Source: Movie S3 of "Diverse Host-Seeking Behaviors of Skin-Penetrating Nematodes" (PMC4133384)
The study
The authors compare how infective juveniles (IJs, the developmentally arrested third larval stage that infects hosts) of several parasitic nematode species move, use their bodies on a substrate and respond to heat and odors. The species include human, rat, ruminant and insect parasites.

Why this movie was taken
It belongs to the assays of body posture and movement on "artificial dirt". It shows one IJ of the skin-penetrating rat parasite Nippostrongylus brasiliensis. IJs cannot stand on ordinary agar plates because of surface tension, so the assay uses a 5% agar chip covered with tiny pillars (25 µm high, 25 µm radius, 25 µm interval), seen here as the regular grid of circles. In the assay, IJs acclimate for 10 min and each is then watched for 2 min. No fluorescent marker or stimulus is described for this assay. Single grayscale panel; no clock or scale bar is printed, and the movie's frame interval is not stated.

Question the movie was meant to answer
What does the IJ do with its body on the pillared surface over time, and does it stay on the surface or lift any part off it?

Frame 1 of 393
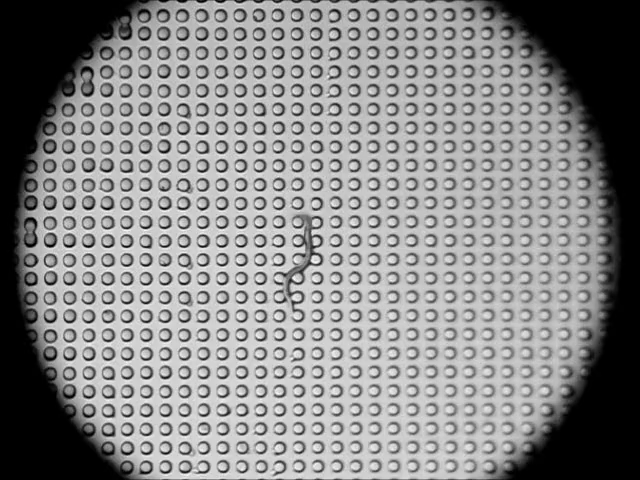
A single *Nippostrongylus brasiliensis* infective juvenile, a non-feeding, arrested third-stage larva, must find a rat and enter through its skin using stored reserves. Nematodes move by contracting dorsal and ventral longitudinal body-wall muscles in alternation against a pressurised body and elastic cuticle, sending bends along the body; sensory neurons in the head steer this motor program. Some skin-penetrating larvae also nictate, raising and waving the front of the body, which probably improves contact with a passing host. On flat agar, the water film's surface tension holds larvae down. The pillars offer raised supports, so the assay can ask whether this larva crawls, rests or stands, with no host cue described.

At present the larva holds a shallow S, its mid-body bends running between and against neighbouring pillars, which could serve as push points for crawling. The finely tapered end is probably the tail and lies in focus near the substrate. The opposite, blunter end, probably the head, turns sharply aside and blurs while the adjoining body stays crisp. That suggests the head is already lifted above the focal plane, although a quick sideways swing could blur it too. One frame cannot separate these, nor show whether the larva is travelling.

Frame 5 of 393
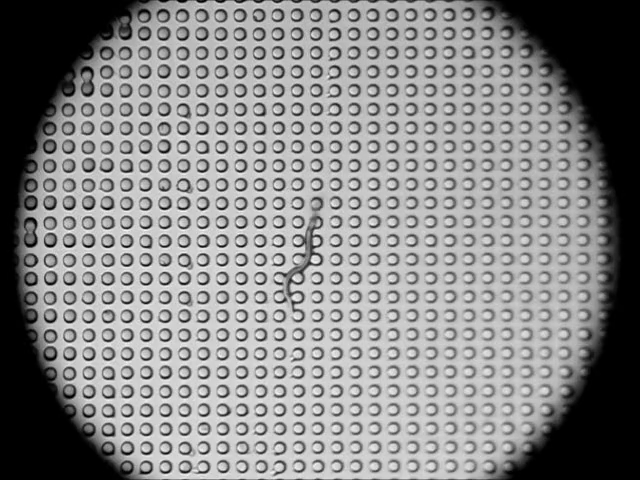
The larva is waving its front end while the rest of the body stays anchored. Over these frames the head sweeps in an arc from one side, through straight ahead, to the other side, and the adjoining front section bends after it. The tail and the mid-body bends keep their places against the same pillars, so no wave is travelling backward to drive crawling.

The head remains blurred throughout the swing and now passes across a pillar instead of threading between pillars. That favours the earlier lifted-head reading, though motion may add blur.

The larva is probably shifting contraction among its anterior muscles while the posterior holds its posture, with the water film perhaps helping to grip it. In *C. elegans*, head muscles have finer, more independent innervation than body muscles, allowing bends out of the dorsal-ventral plane; similar wiring could serve here. Such sweeps could sample the surroundings or seek a host, but this short interval cannot distinguish search from nictation.

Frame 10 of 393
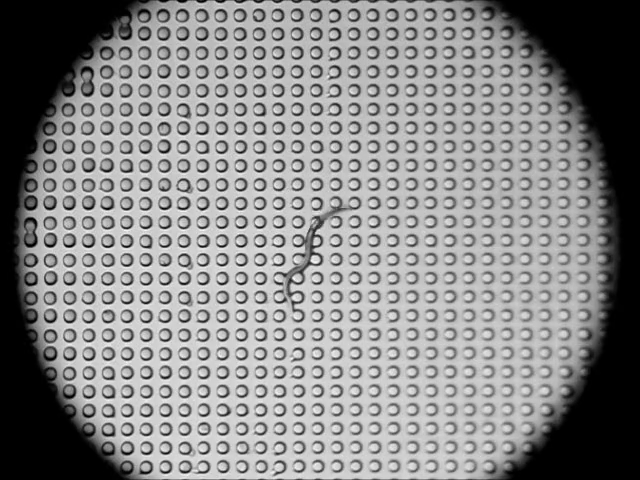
The larva is swinging its raised front end sideways and lowering it toward the pillar tops, while everything behind stays anchored. From a bend where the body crosses one pillar, the visible front section grows from about one pillar spacing to about two, although the tail and mid-body hold their places. A fluid-pressurised body inside a stiff cuticle is unlikely to stretch that much, so the front was probably foreshortened because it was tilted upward. The tip also sharpens late in the swing, supporting descent toward the focal plane, although slowing would reduce blur too. This is the best evidence so far for a lift.

Anterior muscles on one side are probably shortening as lifting tension eases, with the pillar acting as a hinge. Contact with the surface is not resolved.

The front end now looks tapered, so its earlier bluntness was probably tilt and blur; its active sweeping is the better evidence that it is the head.

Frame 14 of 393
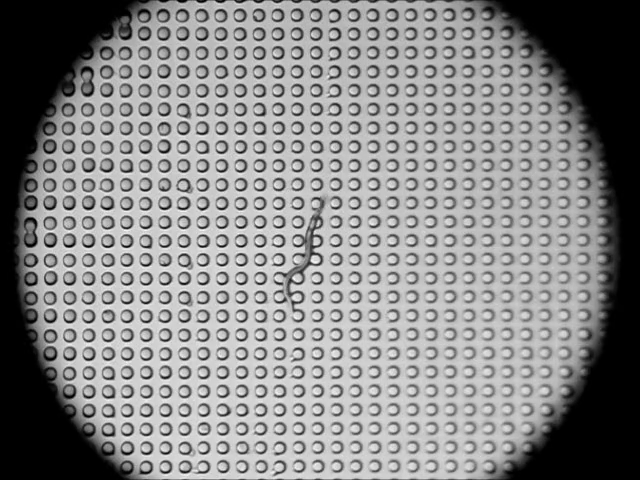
The larva has reversed the sweep and raised its front end again, so the lowering was one phase of a repeated up-and-down wave, not a return to crawling. From the same pillar, the front section swings back from the side to nearly straight ahead. Its visible length shrinks from about two pillar spacings to a little over one as the tip loses focus. Most of the swing comes early. By the last two frames the head has almost stopped, yet it stays blurred, so motion alone is a poor explanation and a tip above the focal plane fits better.

Anterior muscles opposite those used in the last swing are probably shortening, with added tension on one face tilting the front upward. The tail and mid-body bends hold against the same pillars and probably brace the lifted part. This strengthens the case for partial standing with waving, but its purpose, host search or general exploration, remains open.

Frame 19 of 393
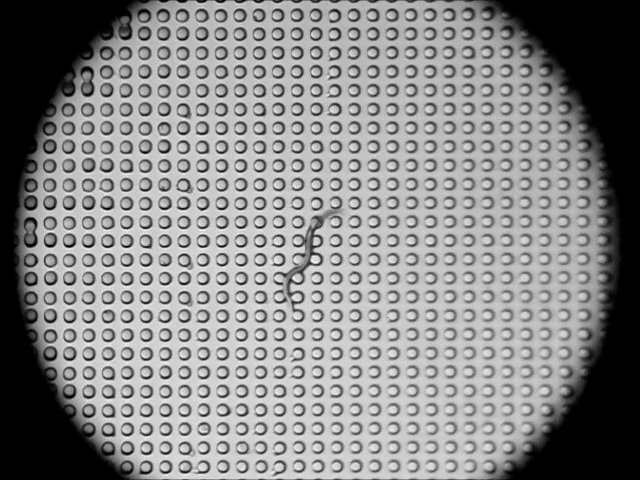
The larva keeps waving its raised front end from the same anchored base, now pausing before a quick sideways stroke. The front section first stays almost straight ahead, then bends gradually aside, and its largest swing comes in the last step. The bend is concentrated where the body crosses the same pillar, while the tail and mid-body hold their places, so this is still not crawling.

Anterior muscles on the inside of the bend are probably shortening as the opposite side relaxes. The visible front section shrinks slightly, to about one pillar spacing, then lengthens to about one and a half as it swings. This suggests that the larva tilts upward a little more before partly lowering into the stroke. The tip stays blurred even in the slow phase, which supports a sustained lift, although speed probably adds blur at the end.

The uneven timing suggests flexible control rather than a steady rhythm, but whether the larva is searching for a host remains open.

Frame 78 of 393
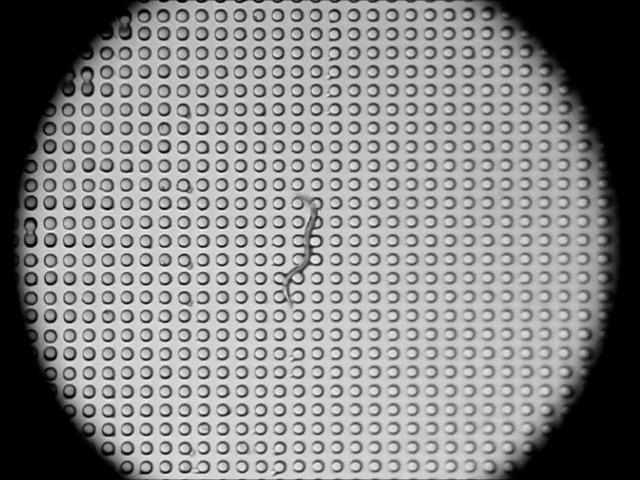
The larva lowers its front almost to the pillar tops, lifts it again and goes on waving, so the stand is interrupted but sustained. After swinging through straight ahead it stretches the front far to one side, where the head becomes crisp to its pointed tip, the clearest descent so far. The visible front gains about 1.3 pillar spacings (roughly 100 µm), too much for stretch, and stays well defined for about 15 frames before the blur returns. Contact is probable but not resolved.

The waving then settles into a repeat of about 16 frames: a quick extended swing to one side, a return to a short, blurred pause near straight ahead, and a slight bend the other way. Opposing anterior muscles probably take turns. In that last bend the flexing point lies about one pillar farther forward.

The tail was fixed at first, but soon after the front came down it starts to creep, by about a third of a pillar spacing. The body threads forward through its unchanged bends. Crawling nematodes do this too, so fixed bends alone do not rule out slow travel. Waving with so little advance still fits nictation, although sensory search is possible.

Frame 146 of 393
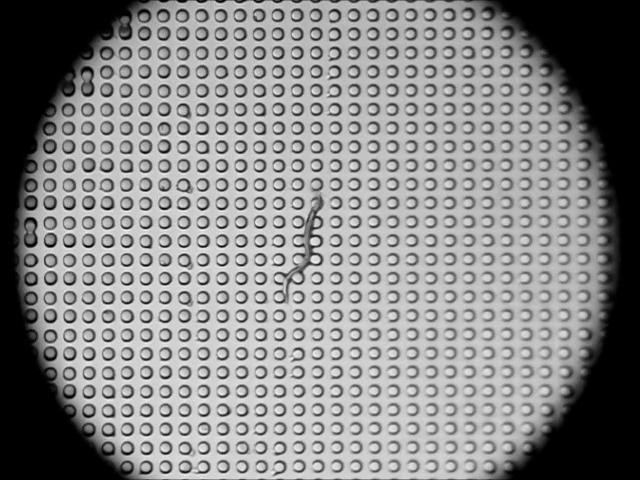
The larva makes another long reach with its front and then resumes waving from a base that has moved forward along the body's own track. The front crosses from one side through straight ahead to the other, extending to its greatest visible length so far, and is crisp through most of its length. It has probably tipped down toward the pillar tops, this time on the opposite side from the earlier descent. Afterwards the front shortens and blurs again, as expected if it is raised.

From then on the body stays beside the pillar that had served as the hinge, instead of swinging across it, so the bending zone lies about one pillar farther forward. Meanwhile the tail straightens and advances by about another third of a pillar spacing. The mid-body bends keep their places, so the body is threading through them slowly; weak propulsion or passive slip could do this, and the water film probably holds the newly seated section.

In the latest sweep the front takes about six frames to swing aside and about four to return, perhaps helped by release of tension and elastic recoil. The tip ends as a faint haze over the next pillar, which fits a raised head. Such waving with no host cue described still suggests self-sustained nictation.

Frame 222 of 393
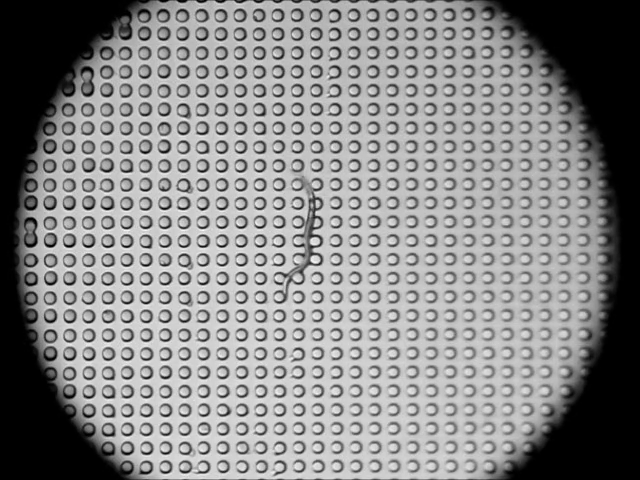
The larva is still partly standing and waving on the same base, more than halfway through the movie, with little forward progress. Its mid-body bends grip the same pillars. The tail tip has drawn forward by only about a fifth of a pillar spacing, so the slow slide is easing.

The sweeps keep repeating, roughly every 16 to 21 frames, but the swings toward the side favoured earlier are becoming shallower. In the latest cycle the front starts slightly to one side, blurred, then quickly crosses to the other. From there it lengthens steadily while swinging back through straight ahead, reaching its longest visible extent before it bends to the first side. There the tip briefly becomes better defined but stays paler than the body behind it, so the head has probably come lower without clearly touching the pillars. It then blurs again, suggesting a renewed lift. Height therefore does not simply follow sideways bending.

Anterior muscles on opposite sides probably alternate while those on the upper or lower face adjust the tilt, and a separate, sustained drive holds the rear. The persistence supports nictation, but each dip could also let head sensory endings sample the surface; contact is not resolved.

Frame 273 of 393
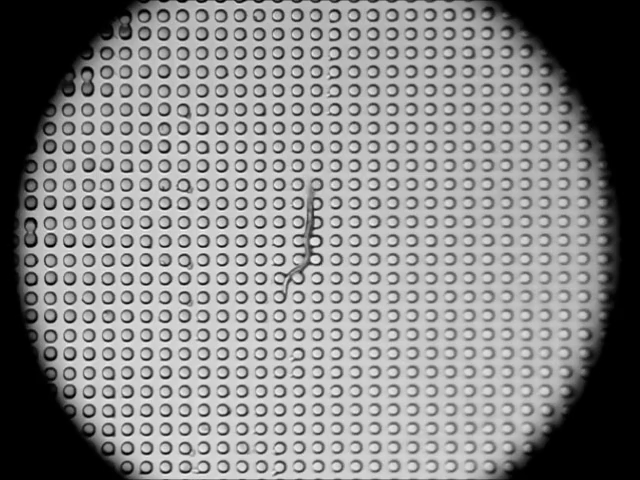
The larva is still partly standing and waving, and the side it bends to most deeply has now switched. Early in the movie it swung about two pillar spacings or more to one side and only slightly to the other; now the deep swings, nearly two spacings, go to the formerly weak side. Its tail tip has hardly moved and its mid-body bends hold against the same pillars, so the rear probably provides a stable brace while only the front stays active.

In the latest cycle the front swings quickly and deeply to the newly favoured side, then returns fast at first and more gradually toward straight ahead. It crosses into a shallower bend on the other side before straightening again. The larva's total outline is roughly 60 to 75 µm longer in the deep swing than when straight. That again fits an upward tilt that hides length from above. The tip stays blurred even at the deepest swing, so the larva may have kept its head raised; dipping is not part of every stroke.

The switch makes a fixed muscle asymmetry unlikely. The drive to opposing anterior muscles has probably shifted, or the forward slide has changed how the braced body directs the front. Persistent waving with almost no travel continues to favour nictation.

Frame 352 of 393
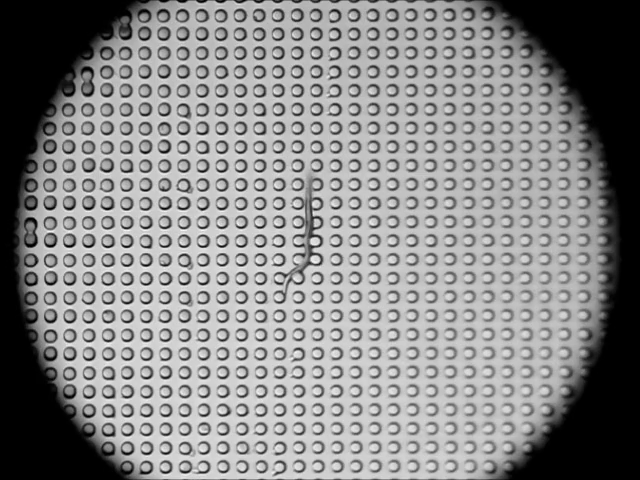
The larva remains anchored in its partial stand late in the movie, with no crawling wave. Its tail and mid-body bends match their earlier places against the same pillars, so the brace is still stable.

In the latest wave, the raised front bends sharply near its tip to one side, crosses quickly to the other in a broader curve, then reaches forward and straightens. The straight front ends about four-fifths of a pillar spacing (roughly 60 µm) farther out than when it was straight before the wave, too much to be body stretch, so its upward tilt has probably decreased. The tip stays blurred while almost still, so the head probably remains above the focal plane. The larva can thus reach out while straight and still raised, and probably controls pitch partly independently of side-to-side bending.

Different lengths of anterior muscle are probably recruited for the tight and broad bends. Such flexible, sustained waving still favours nictation, although sensory sampling could occur simultaneously.

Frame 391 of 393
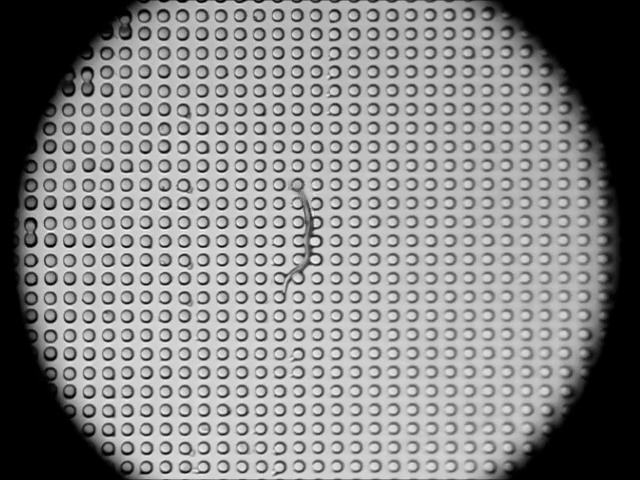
The larva ends the movie much as it began, partly standing and waving its front from an anchored base. Its tail and mid-body bends still hold against the same pillars, with no crawling wave.

In this last stretch the front holds a bend near its tip to one side, springs nearly straight within about two frames, and crosses to a shallow bend on the other side. There it stays for about five frames with the blurred head over a pillar, then sweeps quickly back to the first side in a broader curve that starts farther back along the body. The larva therefore alternates sides, but the strokes differ in depth, hold time and length of body used. It probably recruits only the foremost muscles for the tight bends and a longer stretch for the final one. The head stays blurred through slow and fast phases, consistent with a sustained lift.

Across the movie, this larva advances only about one pillar spacing and appears to raise only its front. That supports partial nictation without a described host cue, although its height, and whether waving also serves sensory search, remain unresolved.

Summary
A *Nippostrongylus brasiliensis* infective juvenile bends by contracting its body-wall muscles against a pressurised body and elastic cuticle. Here it probably uses two programs at once, a held rear posture and an active front. From frame 1 to 391 its mid-body bends brace against the same pillars while roughly the front third waves. The front shortens and blurs, even when nearly still (frames 14, 64), as expected if tilted upward. It lengthens and sharpens in some reaches (frames 38, 98, 220), suggesting lowering; the clearest is at frames 37–50, when the head is crisp to its tip. Height and side-bending are partly independent, since the front also lengthens while straight (frames 216, 352).

The waving is rhythmic throughout: sweeps to one side recur about every 17 frames (range 13–24, 23 peaks). Its deeper side switches, from more than two pillar spacings one way early on to nearly two the other way by frames 239–257. The body also creeps forward about one pillar spacing (roughly 75 µm), starting around frames 30–50, mostly done by about frame 180 and slowing afterwards, threading through its standing bends. Real timing is unknown.

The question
The movie answers it partly. It clearly shows a larva waving its front over a braced rear, with only slow forward creep and no sustained crawling (frames 1, 78, 273, 391). It strongly suggests that the front leaves the surface: blur in slow phases (frames 14, 64, 352), and visible-length changes of about 100 µm that are too large for stretch, fit a tilted, raised front. In a *Strongyloides ratti* larva filmed the same way, the front is blurred while waving from a braced rear and becomes sharp when the larva comes down and crawls off. Because the view is from above, lift height and head contact are unresolved. The rear appears to stay down, and I saw no whole-body standing. Other workers score nictation when more than a fifth of the body is off the substrate (PMC10393159); the waving part is long enough to meet this if most of it is lifted. This favours partial nictation in one larva, without showing how common it is or what it is for.

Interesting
1. The larva creeps forward about one pillar spacing while waving, beginning around the time the front comes down (frames 37–50). The hinge moves forward by a pillar too: after about frame 100 the body stays beside the pillar it used to swing across. So the creep probably lengthens or shifts the braced part more than it feeds the raised part. The displacement is fairly certain, its cause (weak propulsion, a pull from the lowered front, or passive slip) is not. Tracking body landmarks on smooth and sticky pillars, with immobilised larvae as controls, would separate these.

2. The sweeps keep a fairly steady period although their shapes vary. An anterior rhythm generator modulated by sensory input could do this; in *C. elegans*, crawling undulation fits a relaxation oscillator (PMC8560089). The regularity exceeds that of matched random fluctuations over the whole movie, but is weaker after about frame 235. Timed head-angle recordings in many larvae, with and without host odour or heat, would test it.

3. The favoured side of the sweeps reverses during the movie. The larva may be redirecting its search, or the slow creep may change how the braced body aims the front. The reversal is well measured but seen once. The front also ends farther out late on, but forward creep is enough to explain this, and its tip is fainter, so there is no sign of a lasting descent. Simultaneous side and top views would measure pitch, roll and contact.

